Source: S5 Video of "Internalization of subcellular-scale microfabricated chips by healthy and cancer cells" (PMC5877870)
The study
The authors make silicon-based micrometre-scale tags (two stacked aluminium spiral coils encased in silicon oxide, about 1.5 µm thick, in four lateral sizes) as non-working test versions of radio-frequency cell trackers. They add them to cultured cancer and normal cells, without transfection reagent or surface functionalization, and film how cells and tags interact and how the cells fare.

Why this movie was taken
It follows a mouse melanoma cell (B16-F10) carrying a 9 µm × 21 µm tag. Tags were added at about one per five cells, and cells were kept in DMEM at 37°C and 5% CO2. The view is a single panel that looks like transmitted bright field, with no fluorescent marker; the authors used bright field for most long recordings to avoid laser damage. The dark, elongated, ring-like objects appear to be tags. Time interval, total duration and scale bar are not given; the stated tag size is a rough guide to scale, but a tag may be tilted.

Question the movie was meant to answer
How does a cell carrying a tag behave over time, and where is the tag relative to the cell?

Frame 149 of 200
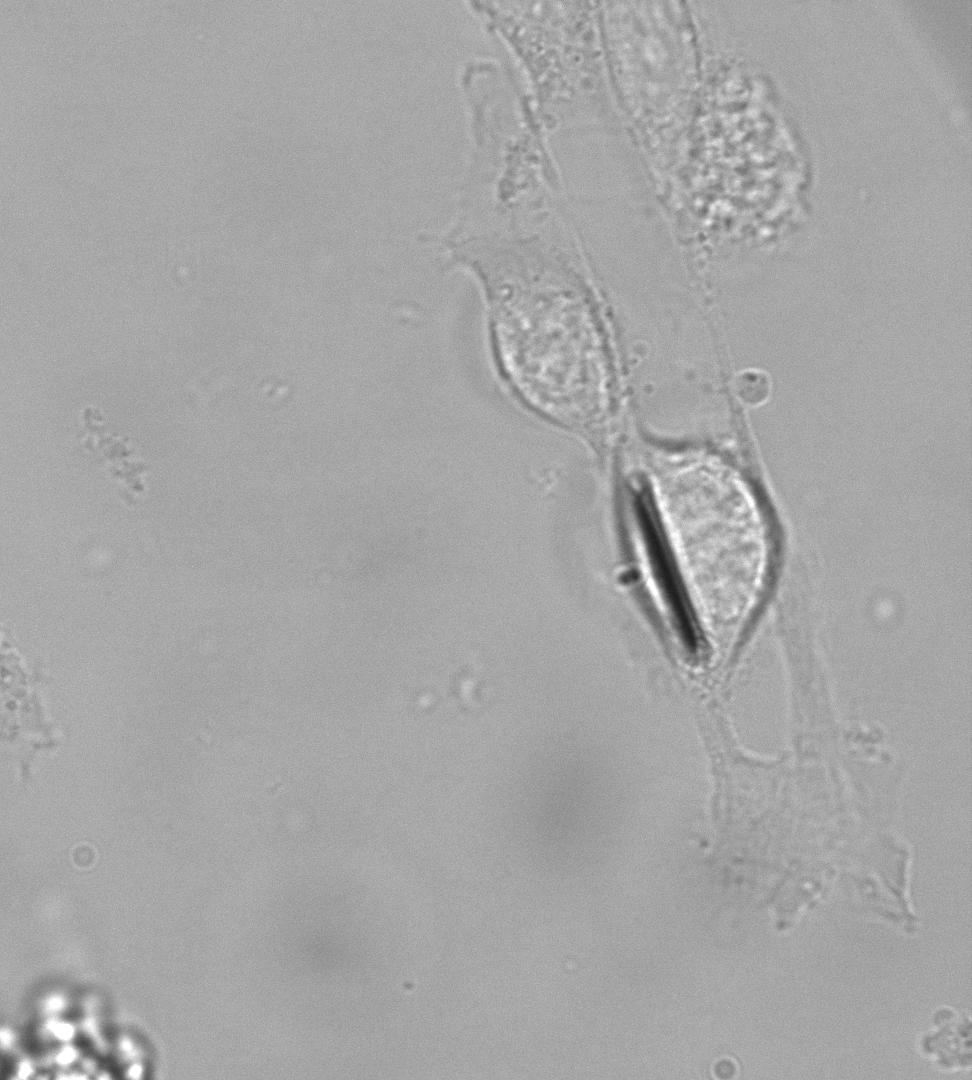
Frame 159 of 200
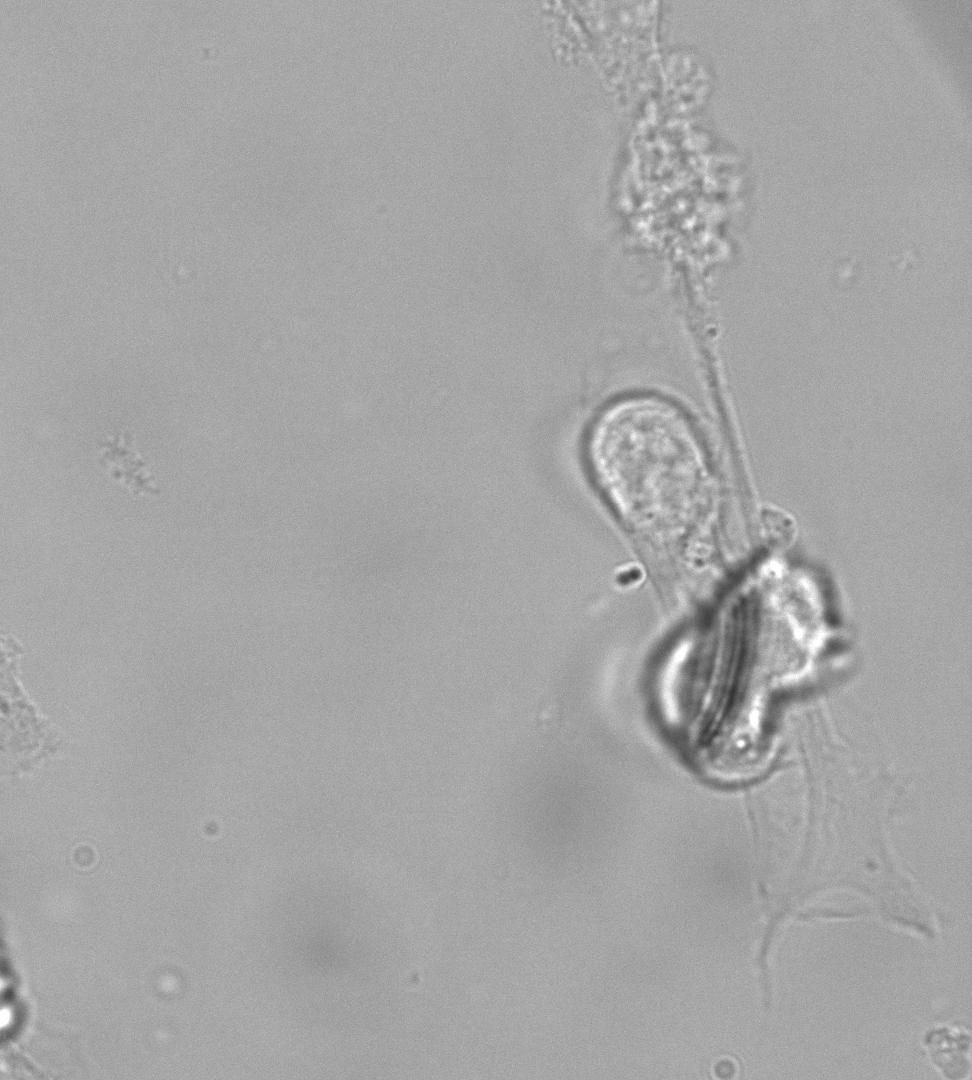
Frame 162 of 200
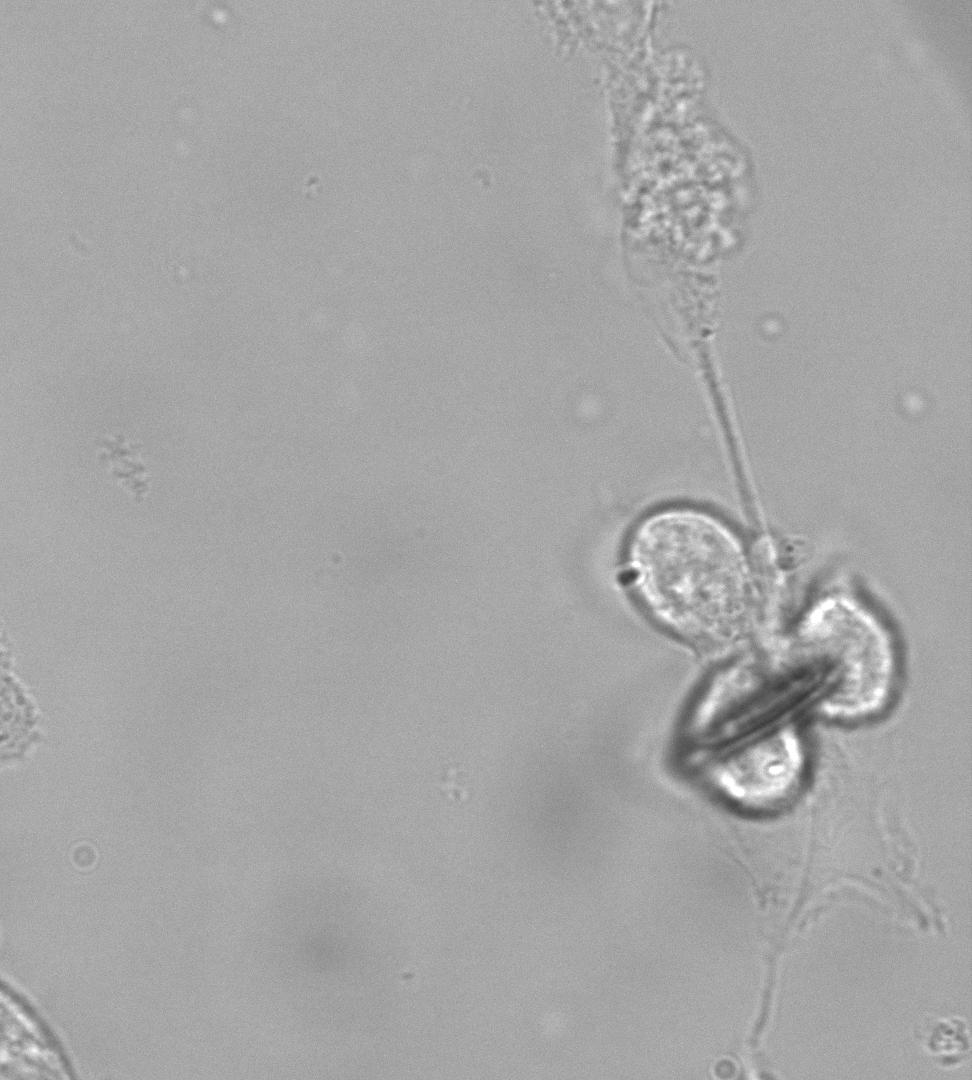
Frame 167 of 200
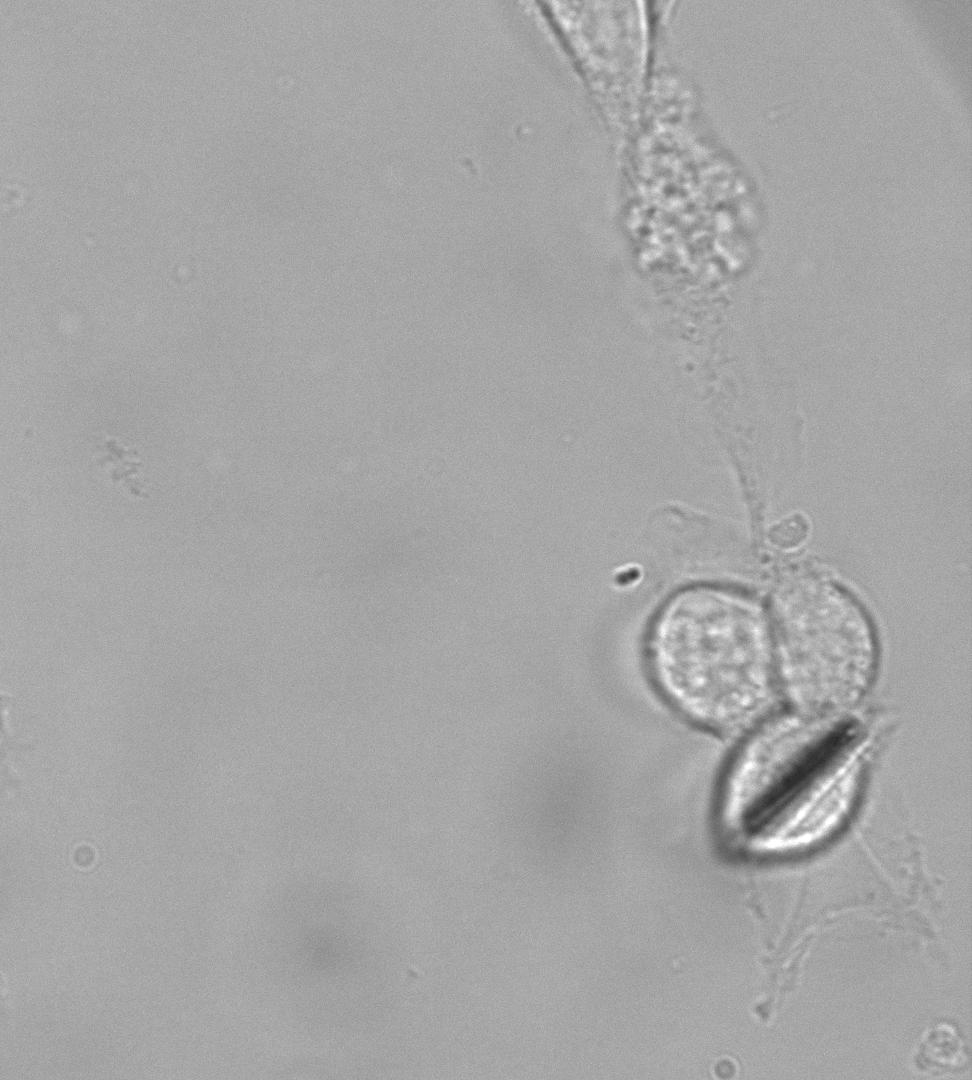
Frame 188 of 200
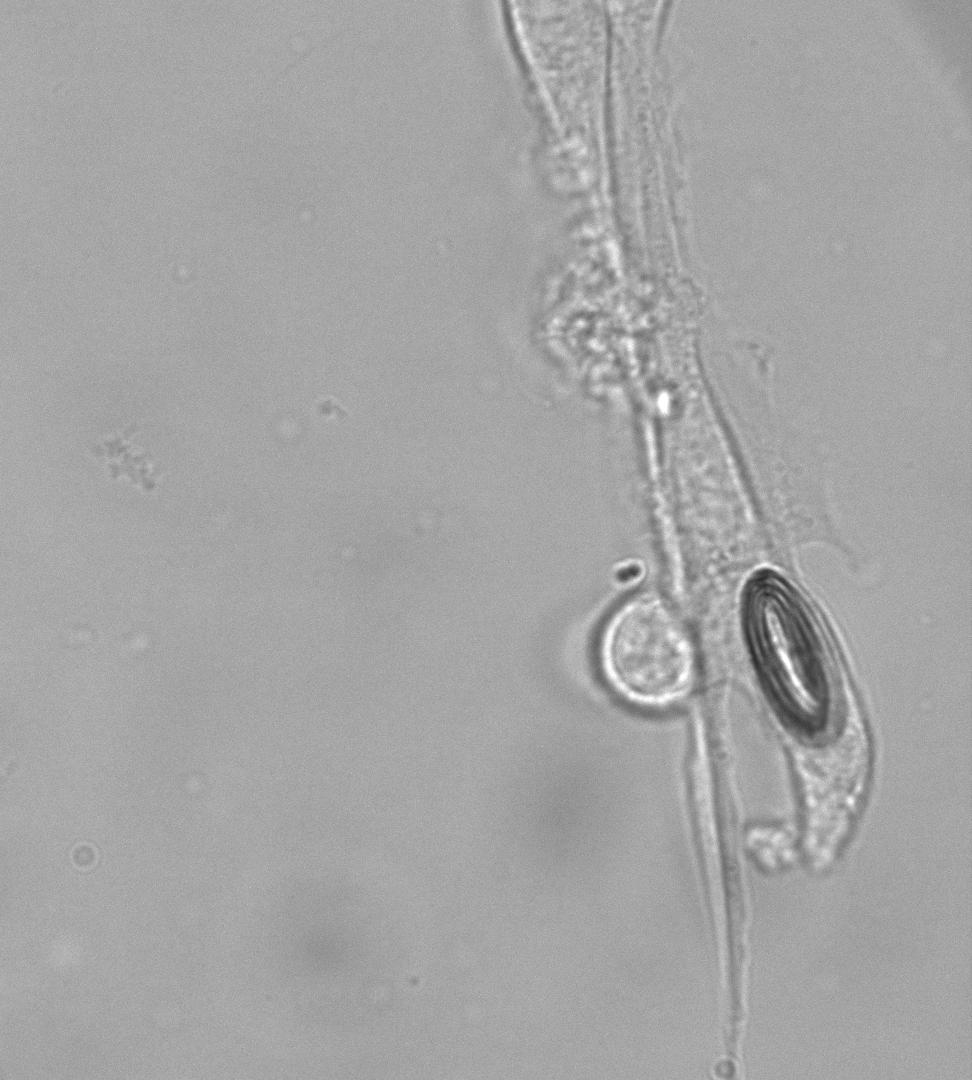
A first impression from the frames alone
The rounded daughter's outline looks shorter than the tag, which appears foreshortened and pitched up inside it. Seen: by frame 171 the tagged daughter is a refractive round body whose outline looks clearly shorter than the 21 µm tag measured in flat frames. The tag itself looks like a shortened dark wedge, and it regains full length and face by frame 177. The notes describe rolling about the long axis, but shortening implies that the long axis also lifted out of the dish plane. Inference: a plate longer than the cell is held within a closed contour by cortical tension. This is perhaps the strongest geometric argument for enclosure in the movie, and it suggests that newborn cell size sets an upper limit on cargo.

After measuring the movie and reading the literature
Rounded daughter cell holds its long chip tilted
In the one tagged melanoma division filmed, the daughter that kept a 21-micrometre chip was briefly only about 17 micrometres across, and the chip was tilted up by roughly 50 degrees before lying down again, almost flat, as the cell spread.

First, what could not be tested: this file has no z-stack, membrane dye or excluded dye, no change of tension, and one tagged division. Enclosure and mechanism are therefore inferences.

The observation itself holds, in 1 of 1 tagged melanoma daughter. The tag is a good ruler. Flat, it measures about 200 by 87 pixels, the 21:9 aspect it was made with, and on edge before mitosis it is still 198 pixels long. After cleavage it shortens: profiles that stop at the bright gap between tag and rim give 121-127 pixels in frames 170-172, and two other methods give 127-128 in 171-172, one with wide ranges. This is a pitch near 50 degrees. Focus agrees in most frames, with the sister-side end sharper in 170-172 and 174-177, but not in 168-169, and it is reversed in 173.

The daughter's outline in 170-172 is 17-18 µm along the tag and about 15.5 µm across. Two details need correcting. Until about 167 the outline is a teardrop nearly as long as the tag, pointed over its far tip. And recovery is partial: 184-193 pixels after 177, falling to 171 in the last frames.

My reading is that this daughter wraps most of the tag and that tilt lets a long plate fit a short, round body: the height needed, about 16 µm, is near the cell's own width. Foreshortening alone is not proof, since a plate leaning on a round cell would look alike; the rim drawn round the far tip is the better evidence. The near tip sits at the sister contact, where closure cannot be seen and where anchoring could itself cause the tilt.

Several measurements go against a simple rounding cause. The gap method already gives 139-148 pixels in 164-166, before the outline is round, although the tip is unclear there. The round mother held the tag at 193-206 pixels. In S12, one fibroblast after an apparent division, the tag is shortest while the cell already spreads. S8 fits better: in one round breast cancer cell the tag projects to about half its later length. One spread melanoma cell in S2 stays steady.

The idea that newborn size caps cargo length is not supported: no failure to fit was seen.

The paper reports the division and a tag on edge in a z-stack, not this pitch. The nearest opened result is 20 µm carbon nanotubes that lodge in the contractile ring and block cytokinesis. What remains new is one modest, largely geometric event.

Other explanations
1. Tag outside or only partly wrapped, leaning up against the round daughter (about 25%). It would also foreshorten and may project within the outline, so the geometry does not prove enclosure. Against: pointed outline, then rim, around the far tip; it travels with the cell.

2. Shortening is optical, the far tip being lost in the refractile rim (about 5% as full cause in 170-172; likely to bias 164-167). Against: a bright gap separates tag and rim in 168-172, and the round mother shows 193-206 px. For: the focus gradient is absent in 168-169 and reversed in 173.

3. Pure roll about the long axis (<2%): roll leaves 198 px in 144-150.

4. Tipping about an end held at the sister contact or bridge, rather than cortical tension (about 35%, compatible with enclosure). The near end stays close to one place in 167-172 (hand-placed axes). Untested: no bridge marker.

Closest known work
Nearest opened: PMC4910772, live imaging of MDA-435 cells with carbon nanotubes; fibres of about 5 µm pass into one daughter, some of about 20 µm stay in the contractile ring, slow division to almost 3 h and give binucleate cells. Same: rigid, cell-length cargo in cytokinesis. Differs: 100 nm fibres that stay in the bridge. Left as new: a 21 µm plate that ends in one daughter and is pitched there, in one event.

PMC4891019 (opened in passages): chrysotile in the intercellular bridge, about 20% regression, sometimes delivered to one daughter; in the passages read, no orientation or fit.

PMC5877870 (source, opened): same tags; edge-on roll and division reported, not pitch after division.

Title/opening only: PMC5638882 (gold nanorod orientation tracking, far smaller cargo); PMC7279308 and PMC8446022 (intracellular chips); PMC5668354 (mitotic rounding, no cargo).

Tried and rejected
A check lengths for 165-170 merged tag and rim and gave 169-200 px; replaced by the profile that stops at the bright gap after viewing the strips. Call-18 lengths for 173-177 rejected (bright coil centre). S8 frames 20-32, 64 and 286 onwards, and S12 frames 80 and 130-140, are fragments or merges and not used. S7 frames 8-30 look like round cells with foreshortened tags, not measured. In S12 the two halves after frame 84 may rejoin by frame 100: by eye only, not followed up. My first report said tenting came before tilting and gave the focus gradient without its exceptions; both are now narrowed. No time interval, so no rates.

